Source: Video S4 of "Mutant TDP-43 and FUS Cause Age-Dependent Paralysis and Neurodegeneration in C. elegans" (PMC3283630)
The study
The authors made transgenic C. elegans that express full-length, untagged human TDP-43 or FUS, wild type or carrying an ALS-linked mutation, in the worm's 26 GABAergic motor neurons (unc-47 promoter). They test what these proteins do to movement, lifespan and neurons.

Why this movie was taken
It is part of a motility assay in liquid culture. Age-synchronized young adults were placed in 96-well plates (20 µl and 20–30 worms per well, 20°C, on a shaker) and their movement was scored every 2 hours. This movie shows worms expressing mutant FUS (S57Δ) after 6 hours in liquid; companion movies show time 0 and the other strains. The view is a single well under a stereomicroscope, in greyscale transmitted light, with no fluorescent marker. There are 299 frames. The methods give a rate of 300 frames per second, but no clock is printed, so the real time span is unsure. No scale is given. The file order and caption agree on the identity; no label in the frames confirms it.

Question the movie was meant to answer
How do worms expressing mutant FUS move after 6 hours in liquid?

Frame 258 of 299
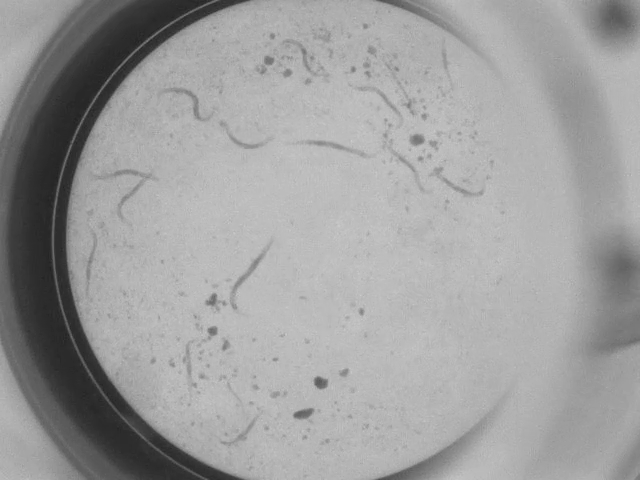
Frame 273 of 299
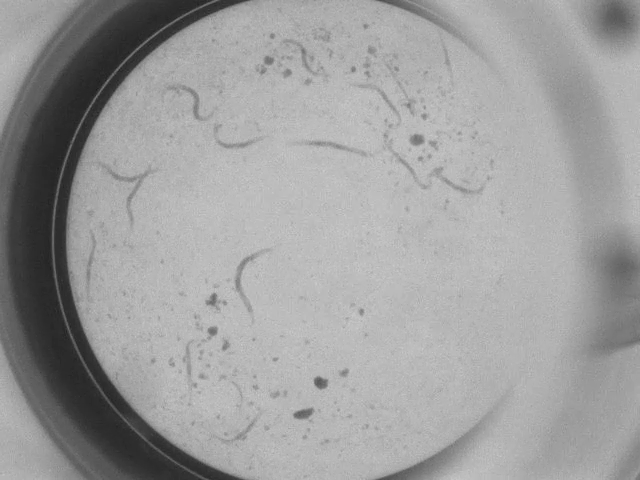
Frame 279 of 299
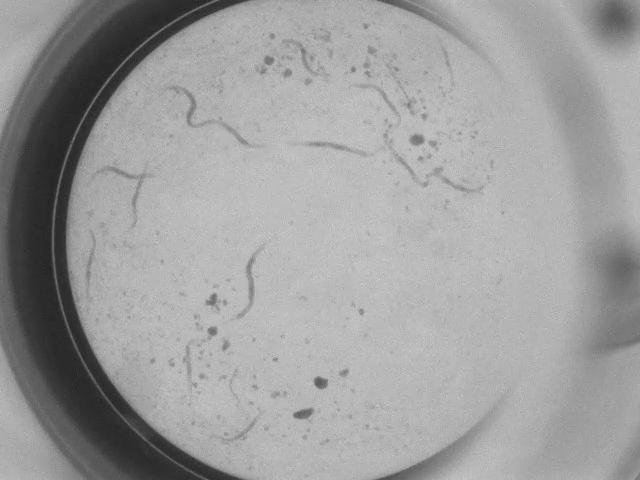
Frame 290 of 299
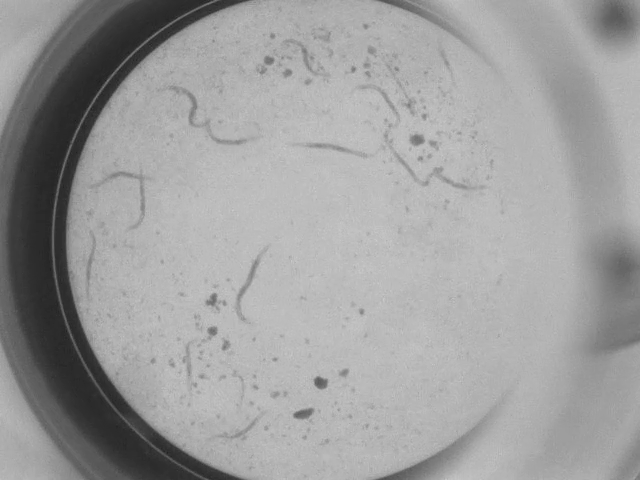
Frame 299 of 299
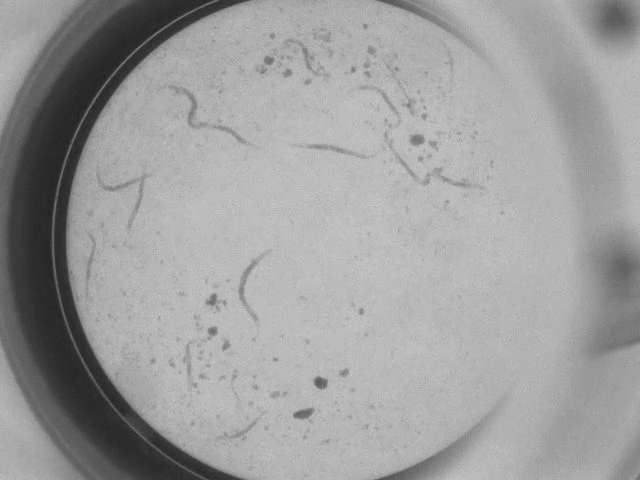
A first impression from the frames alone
A nearly still worm abruptly tightens when another worm's tip reaches it, then keeps the new posture. Frames: the arched worm changes only gradually through frame 273. Within about 4 frames of the swimmer's tip arriving (276-280) it becomes a deep S, and it still has that S at 290 and 299. The change appears to involve mid-body as well as the end being met. Inference: this could be a touch-evoked contraction with no following rhythm, meaning excitatory drive reaches muscle but alternation does not start. It could also be a passive push on a limp body, which would then show very little restoring stiffness. Either reading says something about muscle state that spontaneous movement does not.

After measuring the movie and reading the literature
A swimming worm probably nudges a slow worm
In one encounter, a slow worm's bend deepened when a swimming neighbour reached it; the motion was strongest at the contact, pointed away from the swimmer and partly rocked with its beat, so a push is more likely than a muscle response to touch, though no test could rule the latter out.

The deciding tests were not available: a dead worm met by a swimmer, controlled prodding with calcium imaging, or flow tracers. What follows rests on one event in one worm, and on one comparable contact elsewhere.

The first reader saw an arched worm tighten abruptly when a swimmer's tip arrived, then hold the new shape, and offered a touch-evoked contraction or a passive push on a limp body.

The displacement is real. The lower limb moves 10.5 px left between frames 273 and 281, far above the 0.28 px baseline scatter, with no image drift. The bend near the contact deepens. But the worm already has an S shape before 273. It is slow rather than still, shifting 5-6 px over eight frames earlier with no swimmer near. The new posture is only partly kept: the near limb moves back 4.3 px, then is displaced again with the next stroke, while the far side keeps a shift of about 2.3 px.

Several features favour a push. Motion is largest at the contact (8.9 px), falls to 1.3 px at the far side, and points away from the swimmer. Smaller shifts came at the same stroke phase in the two previous beats. After contact the limb follows the swimmer with a two-frame lag (r = 0.96, 17 frames).

Other measurements do not fit neatly. The mid body starts within about a frame of the near end, so onset order decides nothing. The limb already correlated with the swimmer before overt contact (r = 0.85). The lasting far-side shift and the residual bending (0.5 px against 0.07-0.16 px noise) are more than a pure rocking push predicts. The rigid fit itself is insensitive. A spontaneous or evoked bend added to a push remains possible.

Low stiffness is not shown: part of the shift is undone under contact, but the swimmer could pull it, and force is unknown.

In mutant TDP-43 worms at 6 h, one still worm is met and crossed repeatedly; its body stays within about a pixel. It neither contracted nor was pushed. Three other opened movies gave no comparable contact in sampled frames.

The paper does not report this event; it notes that touch-evoked shrinking was weakly penetrant, and Figure 10 counts paralysis only. Later work found shrinking after harsh touch in wild type too.

Conclusion: most likely (about 75%) a crowding effect, of low interest, with cause untested. A caution by inference: a neighbour may move a worm that would otherwise be scored immobile.

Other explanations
Touch-evoked contraction without rhythm (about 10%). For: onset within a few frames of contact, a deeper bend, a lasting far-side shift. Against: no far-side lead, motion away from the swimmer, partial return in step with it, forerunners before overt contact. The traced stretch lengthens from about 49 to 53 px rather than shortens (weak, its endpoint slides round the loop).

Coincident spontaneous bend, alone or added to a push (about 15%). For: similar shifts occur with no neighbour (frames 40-50 and 142-152), and the lasting far-side shift. Against: timing; row-118 shift of 10.5 px exceeds the previous maximum of 7.0, itself at a swimmer beat.

Limp body with very little restoring stiffness: not supported and not measurable. About 40% of the near shift is undone while the swimmer still touches, but the returning swimmer could pull it, and force is unknown.

Decoding or tracking artefact: excluded for the main shift (no drift, visible by eye).

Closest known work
Nearest: PMC7986531 (opened): wild-type and GABA-transmission mutants both shrink after harsh touch, and mutants are slow afterwards. Differs: controlled harsh touch; here one uncontrolled contact and no shortening seen.
PMC3283630 (source, opened): same strain; weakly penetrant shrinking on touch.
PMC3407135 (opened): same strains and liquid assay for drug screening; in passages read, touch is tested only in zebrafish.
PMC2834598 (opened, abstract passages): normal swimming and quiescence bouts in liquid, so a still worm need not be paralysed.
Searches for worm-worm mechanical interaction and passive mechanics of paralysed worms gave no direct match in this index. What is left as new: nothing established, only an unreported single encounter.

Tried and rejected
Onset order near versus far: both begin at about 275-276, uninformative. Rigid fit as proof of no bending: rejected, because it also fits other intervals well and the tracing smooths the loop corner. Limb-swimmer correlation as a clean before/after test: rejected, since r = 0.85 already at 236-253 and windows are under one beat. Far-tip brightness: drifts slowly, no clear event at 276. Neighbour worm on the right, close to the upper swimmer early on: viewed only, no abrupt posture change seen. Swimmer tip detection fails from 280, because the two worms merge into one object. mTDP-43 worm: row readings at x of 188 and above jump to the crossing worm, so only the x=180 readings are used.

